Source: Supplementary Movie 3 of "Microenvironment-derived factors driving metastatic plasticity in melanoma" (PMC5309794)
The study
The authors transplant zebrafish melanoma cells into transparent casper zebrafish, follow the cells by imaging, and ask how the state of the cells relates to their surroundings during metastatic spread.

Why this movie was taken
It follows the morphology of individual tumour cells in a living host. About 50 ZMEL1-GFP cells (mitfa promoter driving human BRAF V600E, p53-/-) were injected into the circulation of casper larvae at 2 days post fertilization. Green is GFP driven by the melanocyte-specific mitfa promoter and marks the transplanted cells; grey is transmitted light showing the larval tail, with the tail fin at right. It is a single view; the vertical brightness step near the left appears to be a join between two image tiles. No clock or scale bar is visible in the frames supplied, and the frame interval and total duration are not stated for this file. Many frames are repeats (about 201 distinct of 2208).

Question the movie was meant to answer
What shapes do individual transplanted melanoma cells have in the larva, and do their shape and position change or stay the same over time?

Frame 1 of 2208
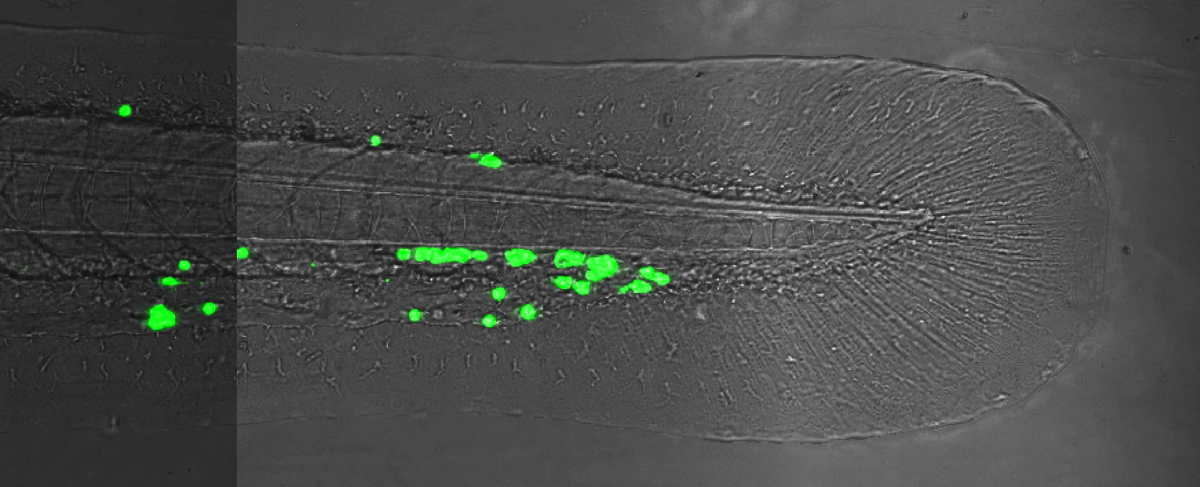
The system is a larval zebrafish tail seeded through its bloodstream with melanoma cells. Blood normally runs tailward in the caudal artery beneath the notochord, turns near the tail tip and returns through the caudal vein plexus. The plexus is embedded in the caudal haematopoietic tissue, a niche for blood stem cells. Intersegmental vessels carry blood between the muscle blocks to a longitudinal vessel along the dorsal side. Injected cells enter this circuit, and in other zebrafish work circulating tumour cells often arrest here, where vessels narrow and flow slows. BRAF V600E and p53 loss drive growth and remove a brake on survival; mitfa-driven GFP shows that these cells keep melanocyte-lineage promoter activity.

The cells have already spread and lodged. Most lie ventral to the notochord: a file of abutting cells fits a cast of the caudal artery, while clumps and singles occupy the plexus region behind and below. A few sit along the dorsal side, probably in or near the dorsal vessel. Isolated cells are mostly round; others are oval or drawn out, perhaps squeezed by vessel walls. The fin fold holds none. Vessels are unlabelled, so one frame cannot say whether cells are inside or have exited. The movie asks whether these shapes and positions persist.

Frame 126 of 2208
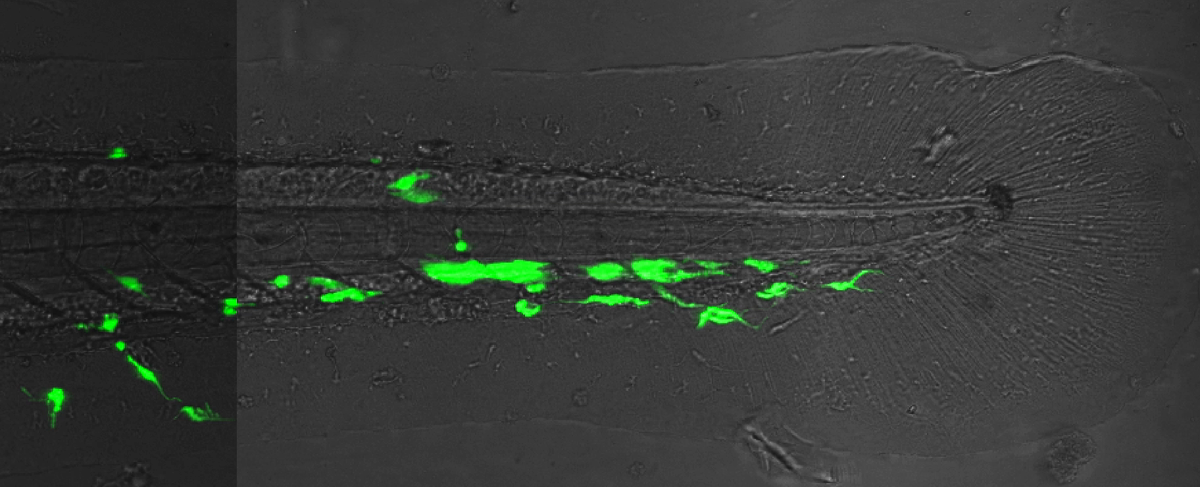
The melanoma cells have switched from passive lodging to active spreading and migration. First they gather: the arterial file shortens by about a third as its bulges fuse, and the tailward cells draw together. Then cells beneath the notochord draw out into spindles with thin processes, probably through actin-driven protrusion and new adhesions to vessel walls or matrix, and the tailward group strings out toward the tail tip.

The compact clump at the ventral edge of the plexus region stayed round longer, then became star-shaped and broke up; its cells now lie separately in the ventral fin fold. The larval tail fin is avascular (PMC3978640), so these cells have very likely left the vessels and are crawling through matrix, which passive squeezing would not explain. The dorsal pair stretched along the presumed vessel, then moved ventrally into the band just above the notochord, at the level of the neural tube.

The arterial cells are now a thick, persistent mass. One cell left it dorsally, perhaps along an intersegmental vessel, and has since rounded up; a second reached out at its headward end, briefly parted from it and rejoined. Shape is therefore changeable and differs by site; division cannot be judged here.

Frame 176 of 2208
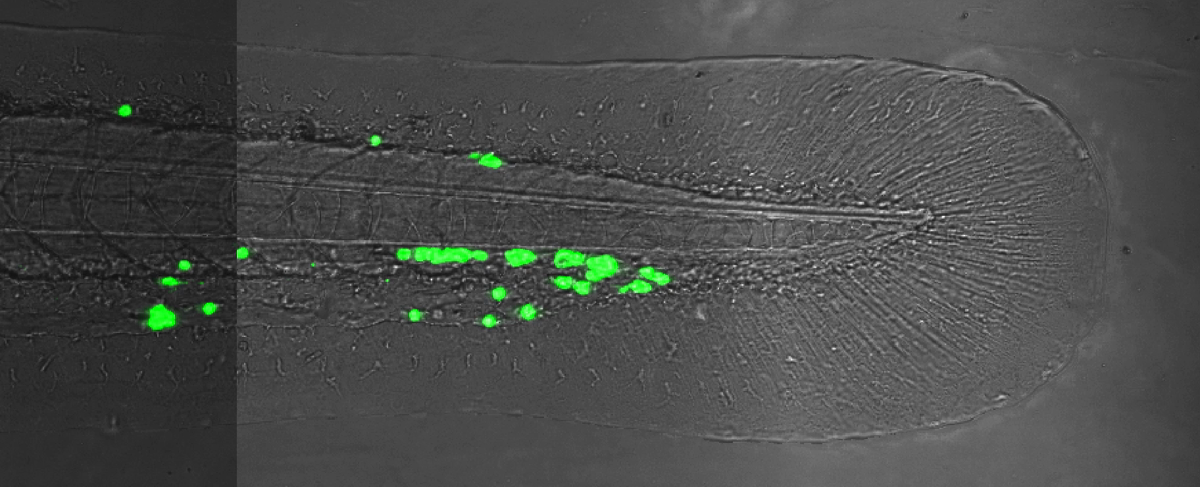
The melanoma cells have not reversed their spread: after a blank stretch the recording starts again at its first image. Scattered fin-fold cells are again a compact ventral clump, spindles are round, and the arterial mass is a file of separate bulges, while every cell and the host's own tissue match the opening view. This is no evidence that melanoma cells toggle back to round.

The return gives a direct before-and-after comparison. The host's tail lengthens by about 9%, so positions are best judged against neighbouring tissue. On that basis the arterial file stays near its original site while it thickens. The leading tailward cell roughly halves its distance to the notochord tip although the tip itself moves away, and the dorsal pair ends up above the notochord, farther headward by nearly the length of the arterial mass. Behaviour thus differs by site: probably confinement and cell-cell contact hold the file, while cells that gain matrix adhesions elongate and crawl. The file's thickening could reflect spreading or division; these frames cannot separate them.

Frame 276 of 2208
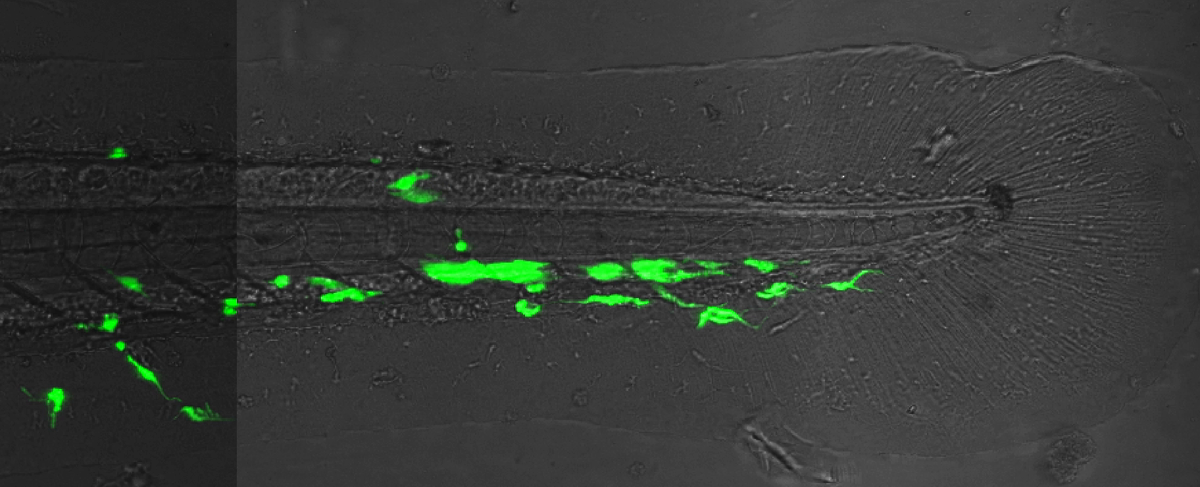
The melanoma cells pass again from lodged to migratory, and because this is the same recording replayed, it clarifies the order of events without being an independent repeat. The arterial file coalesces first, its round bulges fusing in outline into thick lumps. The tailward cells also draw together before one spindle leaves their edge and the rest string out toward the tail tip. Cell-cell adhesion or confinement probably dominates early, with protrusion and traction winning later.

The ventral clump stays compact, splits, becomes star-shaped, then releases separate cells into the fin fold. The dorsal pair stretches along the presumed vessel and turns ventrally; the two cells then overlap in outline, part, and overlap again. The cell extending dorsally from the arterial mass detaches and shrinks to a small sphere with a fragment beside it; it may be retracting or dying. Meanwhile the host's tail lengthens by about 9%, so the larva is probably still growing. The fin margin buckles, perhaps because the growing fin meets its mount, and the notochord tip darkens for an unknown reason, so host stress remains possible but is not shown.

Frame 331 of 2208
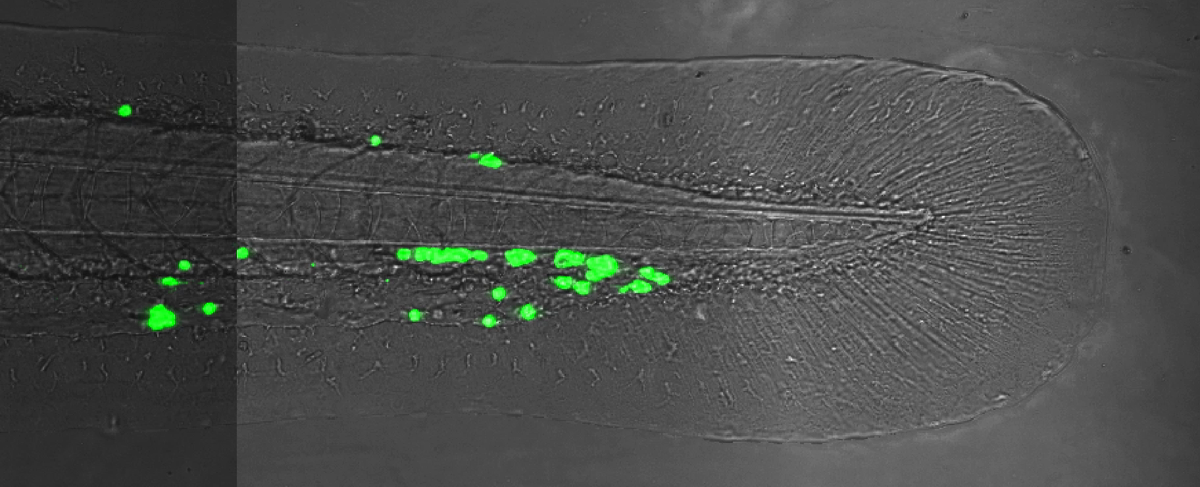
The melanoma cells have not rounded up again. The same recording has restarted after a blank stretch, because the host's smooth fin margin and undarkened notochord tip return along with the compact ventral clump. It is not a new trial.

The start-to-end comparison does sharpen the reading. At the start of the recording, isolated cells in the plexus and along the dorsal side share a smooth, nearly round form, so the later differences between sites probably arise from what each cell meets afterward, though intrinsic differences remain possible. Not every cell becomes migratory: the spacing of the two lone dorsal cells grows by only about 5%, no more than the tail's own lengthening, and the one nearer the tail ends up smaller and dimmer, perhaps dying or leaving focus.

The dorsal pair, by contrast, closes most of its gap to the nearer lone cell. Growth of the host would widen that gap, so this supports active migration.

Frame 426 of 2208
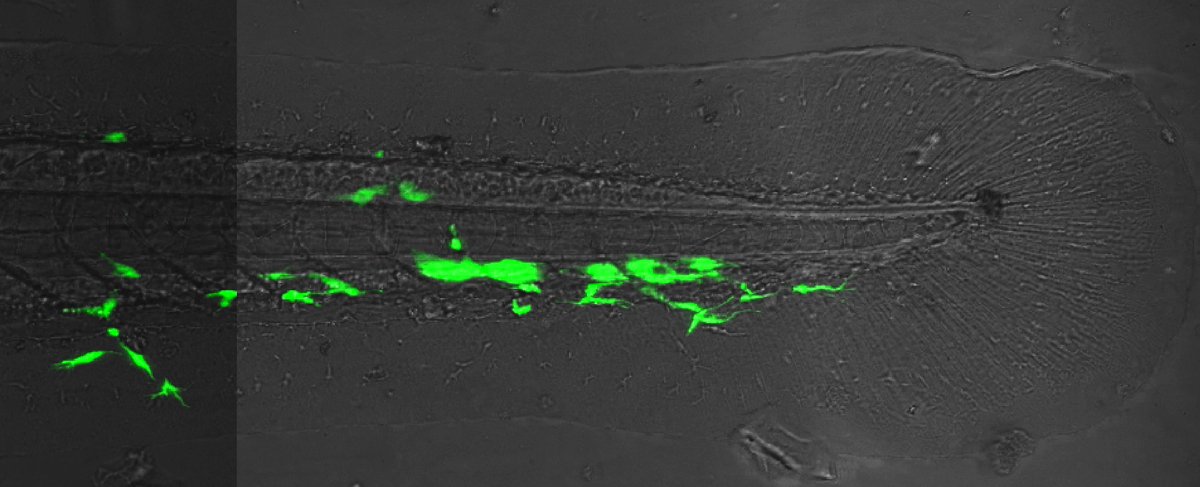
The melanoma cells again go from lodged to spread, in a replay rather than a new trial. Its order of events weakens one explanation: the first spindle leaves the tailward cluster and the ventral clump splits while the host's fin margin is nearly smooth and the notochord tip clear. Visible host change therefore does not trigger spreading, though the later buckling and tip darkening could still accompany something that affects how it continues.

Shape change and travel also separate. The headward lone dorsal cell stays round until the ventral clump has split, then flattens along the presumed vessel almost in place and later shortens again. Below the arterial mass, round plexus cells line up, join into a lobed clump, then branch and thin out, another gathering phase before dispersal. Headward of the mass, a round cell moves a short way tailward but is still about one mass-length away when it is last seen round; thin spindles then lie near that spot, so it probably flattened there rather than joining the mass.

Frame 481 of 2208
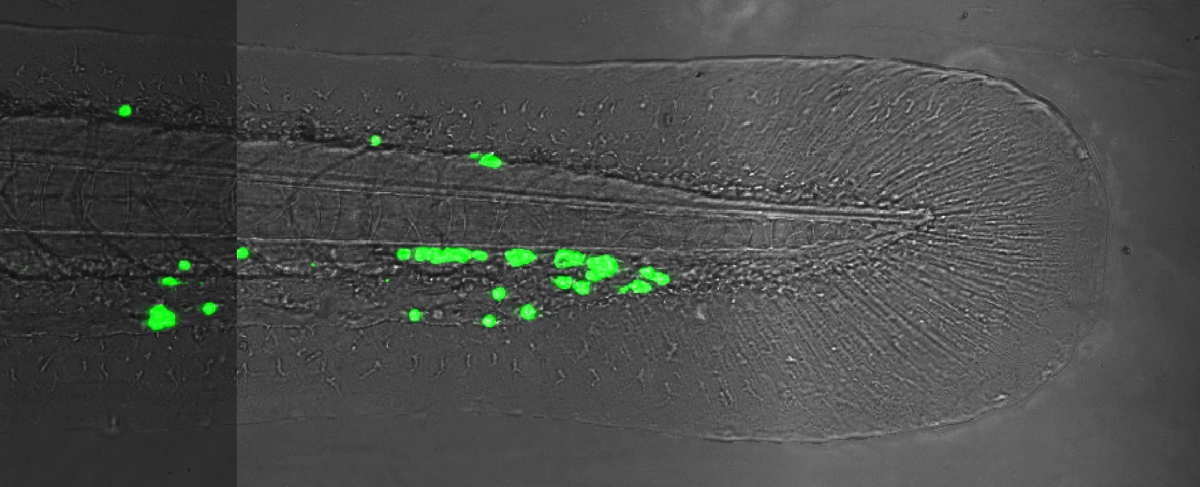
The melanoma cells are still migrating and changing shape late in the run, before another replay restores the rounded, lodged cells and the host's smooth fin margin.

In the ventral fin fold, the cells move apart: one goes ventrally and shortens from a spindle into a compact body with short processes, another spreads tailward, and a third stays elongated between them. Diverging paths argue against bulk tissue flow and fit independent crawling, with shortening probably reflecting rear retraction or a pause to repolarise. In the plexus, one thin cell appears to round up, through lost adhesion or perhaps mitotic rounding. Spreading is therefore not one-way: single cells can shorten without the population reverting.

The leading tailward cell advances and branches, and the dorsal pair comes to overlap in outline, while the arterial mass holds its place. Migration thus continues beside the darkened notochord tip, and the host's tail is still lengthening over this step, so the larva shows no sign of having arrested.

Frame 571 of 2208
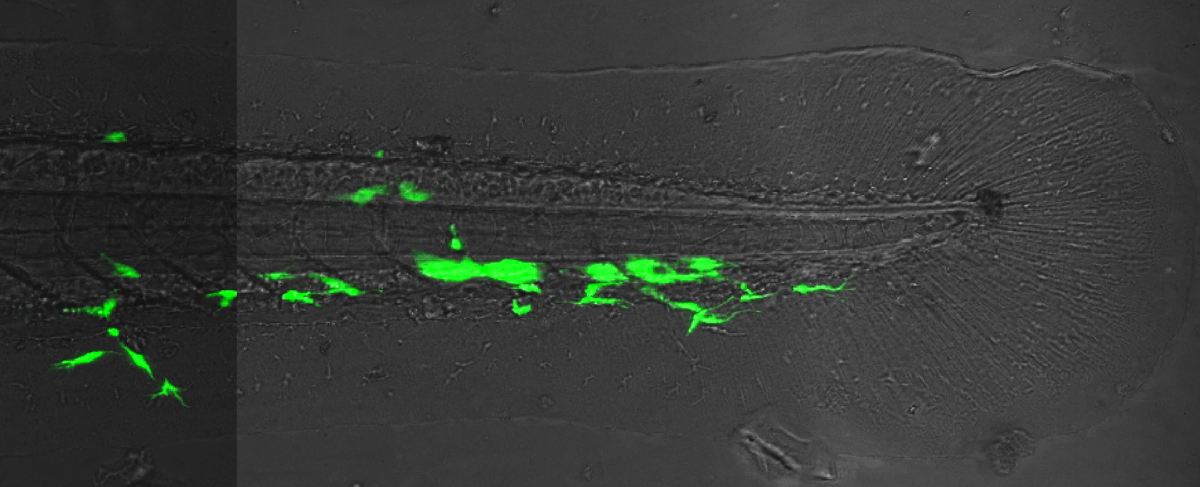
The melanoma cells again go from clustered to dispersed, in another replay, which shows that dispersal runs both ways along the body axis. The tailward cells first compact, then the cluster opens around an unlabelled gap and separates into several masses. Thin cells extend headward from it as well as toward the tail tip and ventrally. Two-way spread alone would not exclude blood flow, because arterial blood normally runs tailward and venous blood returns headward. The slow lengthening of thin processes and the ventral spread out of the vessel region fit self-driven crawling better, perhaps guided by vessel walls or matrix.

The dorsal pair turns ventrally, overlaps, then parts again, so the encounter is brief so far. The cells may repel each other on contact, or simply pass at different depths. The arterial mass stays joined, so stable cohesion is local rather than shared by all cells.

The ventral clump splits and turns star-shaped while the host's notochord tip is still clear or only beginning to darken; the strong darkening follows. Dispersal into the fin fold thus begins before the visible host change.

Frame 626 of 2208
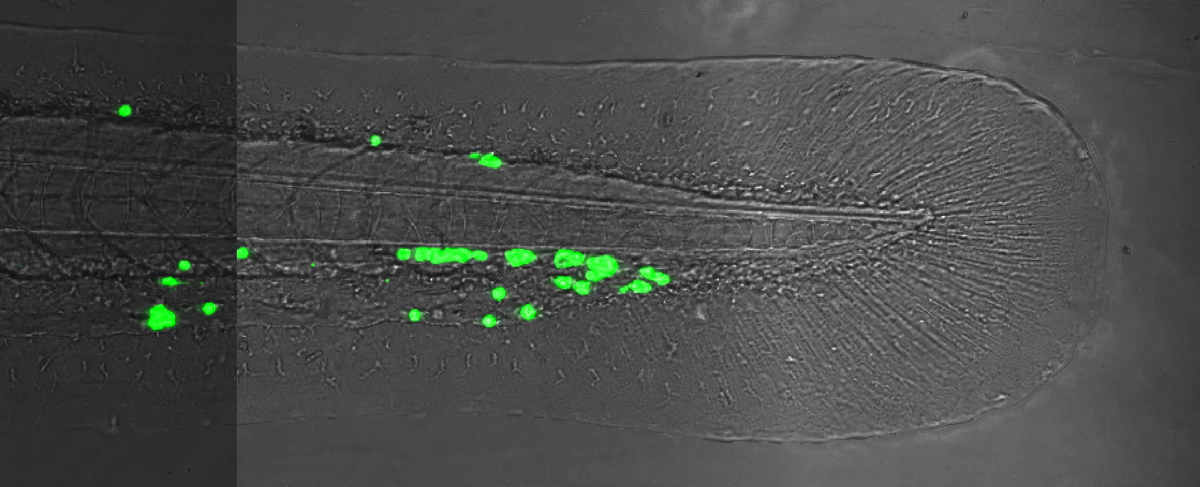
The melanoma cells have not retracted into spheres. The same recording has restarted, since the host's smooth fin margin and clear notochord tip return with the compact ventral clump and rounded plexus cells.

This comparison does show how the arterial cells change. The early file plus the separate clump just tailward of it is slightly longer than the late two-lobed mass, so the clump was probably incorporated. The mass is about one and a half times as thick, however, and covers about 1.6 times the area, whereas the tail lengthens by only about 9%, so tissue stretch cannot explain this. Simple gathering should leave the area unchanged or smaller. The cells have therefore probably flattened, grown, divided or recruited neighbours. The saturated share of the mass is the same at both ends, so overexposure alone is an unlikely cause. GFP area over the whole tail rises by a similar factor, which points to a change shared by most cells, such as flattening or growth, rather than to recruitment by this one mass. The mass may be distending the artery or spilling beyond it, but without a vessel label that stays a guess.

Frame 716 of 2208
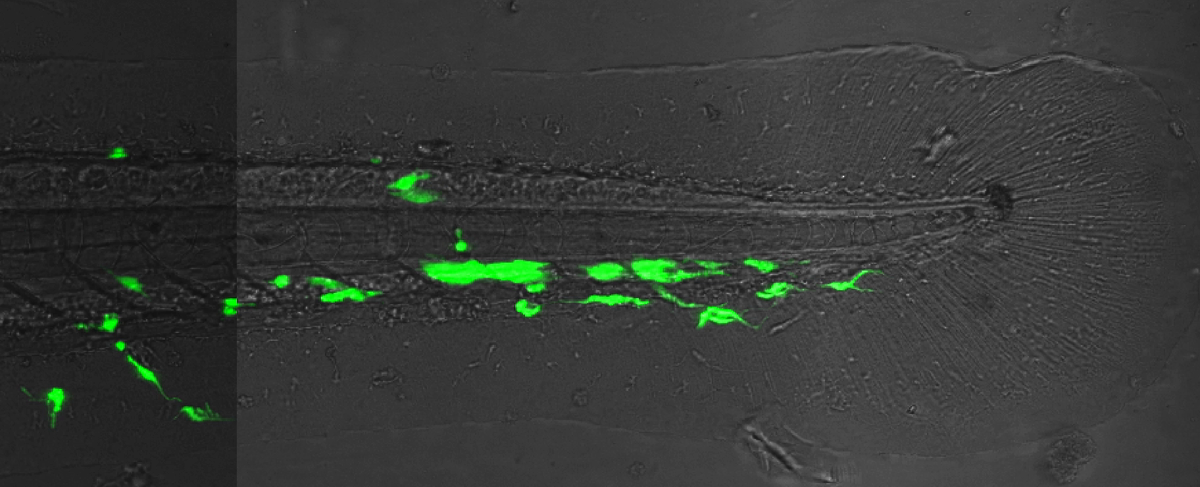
The melanoma cells again go from lodged to dispersed, in another replay, which shows that the arterial mass sends cells out and takes one back. A thin process grows from its headward end, dorsally across the edge of the notochord, and thickens into a spindle. The spindle stands clear of the mass, touches it again and withdraws, leaving a short tapered end. This is probably a cell that probed the tissue and was pulled back by adhesion or confinement, so it adds no new cell and does not explain the mass's thickening. The dorsally extending cell starts as a bulge of the same mass, hangs on by a thin stalk, then separates and shrinks, suggesting failed migration or death.

Surroundings also appear to shape the cells. In the plexus, thin spindles line up along the body axis, probably guided by vessel walls or matrix, whereas cells leaving the ventral clump for the fin fold become star-shaped and point several ways. Several headward plexus cells are later shorter and thicker, so elongation there is partly reversible.

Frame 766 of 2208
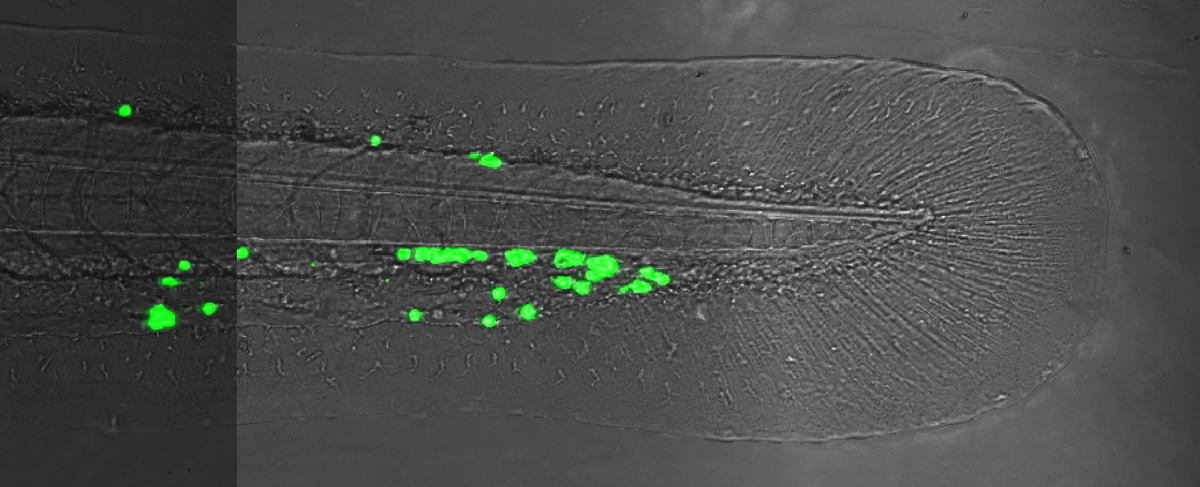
The melanoma cells have not rounded up together. The recording has restarted after a blank stretch, because the host's smooth fin margin and clear notochord tip return along with the compact ventral clump.

Comparing the two ends shows that the cells diversify rather than all elongating. At the start of the recording, nearly every isolated cell is a smooth sphere or oval. Late on, the same tail holds a thick arterial mass, spindles, star-shaped cells and a few small round bodies in the headward plexus. Those round cells may be poorly adhered, entering division or dying; GFP shape alone cannot tell.

Tiny GFP specks also sit in the plexus at the start, far smaller than the cells. They are probably fragments shed by cells under shear or squeezing. Fragmentation may therefore begin before the recording does, so the debris beside the late dorsally extending cell need not reflect host stress.

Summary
Melanoma cells carried into the larval tail by the circulation lodge, then change shape and spread locally. At frame 1 they are mostly round: a file in the presumed caudal artery, clumps and singles in the plexus, and a few cells along the dorsal side. They next gather, as the arterial file shortens by about a third and fuses in outline and the tailward cluster compacts. Spindles and branched cells then leave the clusters, probably using actin protrusion and adhesion. Late in the sequence (frames 126, 276 and 426), cells reach toward the tail tip, the ventral clump has dispersed into the fin fold, and the dorsal pair lies above the notochord, at the level of the neural tube. The arterial mass stays near its original site but covers about 1.6 times its first area, and GFP area over the whole tail rises by a similar factor. GFP persists throughout, although stable GFP could outlast promoter activity.

The rounded states around frames 176, 331, 626 and 766 are replays of the same recording, as is the one at 481, not reversals or new trials. The file repeats one series of about 14 distinct images, separated by blank stretches. There is no clock, so only the order of events is known, not their rates.

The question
Individual cells start mostly round or oval and diversify into spindles, star-shaped cells and small round bodies, while the arterial cells merge into a mass. Shape and position both change for many cells. Comparing frame 1 with 276 or 426 shows this best, especially in the ventral clump and tailward cluster. Change is not uniform: the lone dorsal cells stay near their original places, one of them flattens and shortens again there, and some elongated cells elsewhere also shorten.

The movie answers clearly that shape changes in this host, but only partly for each individual cell. Merging, one focal view, few distinct images and unlabelled vessels limit tracking. One larva cannot show how general this is. The tail lengthens by about 9%, so the host probably keeps growing; the cause of its late fin buckling and tip darkening is unknown, and spreading begins before the tip darkens.

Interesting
1. The ventral clump releases separate cells into the normally avascular fin fold (frames 276 and 426). Extravasation followed by crawling is very likely, though the exit itself is unseen. Imaging in a kdrl-reporter host, with actin or Rac inhibition in the tumour cells, would test this.

2. The arterial mass stays joined while neighbouring groups disperse. One spindle grows out of its headward end, parts from it and rejoins, whereas a cell leaving dorsally stays apart and shrinks. Confinement or cell-cell adhesion may hold the mass. I am fairly sure of the cohesion but unsure of its cause, and the gain in area could be flattening, growth or division. Nuclear and membrane labels, a vessel reporter and cadherin disruption would separate these explanations.

3. The dorsal pair overlaps, lies apart at frame 426, and overlaps again at 276, which is the later stage of the same series. Renewed approach weakens the idea of lasting repulsion. Attraction, a shared track or overlap at different depths could explain it, and confidence is low. Two-colour cells imaged in three dimensions would show whether they touch; ablating one would test its influence.

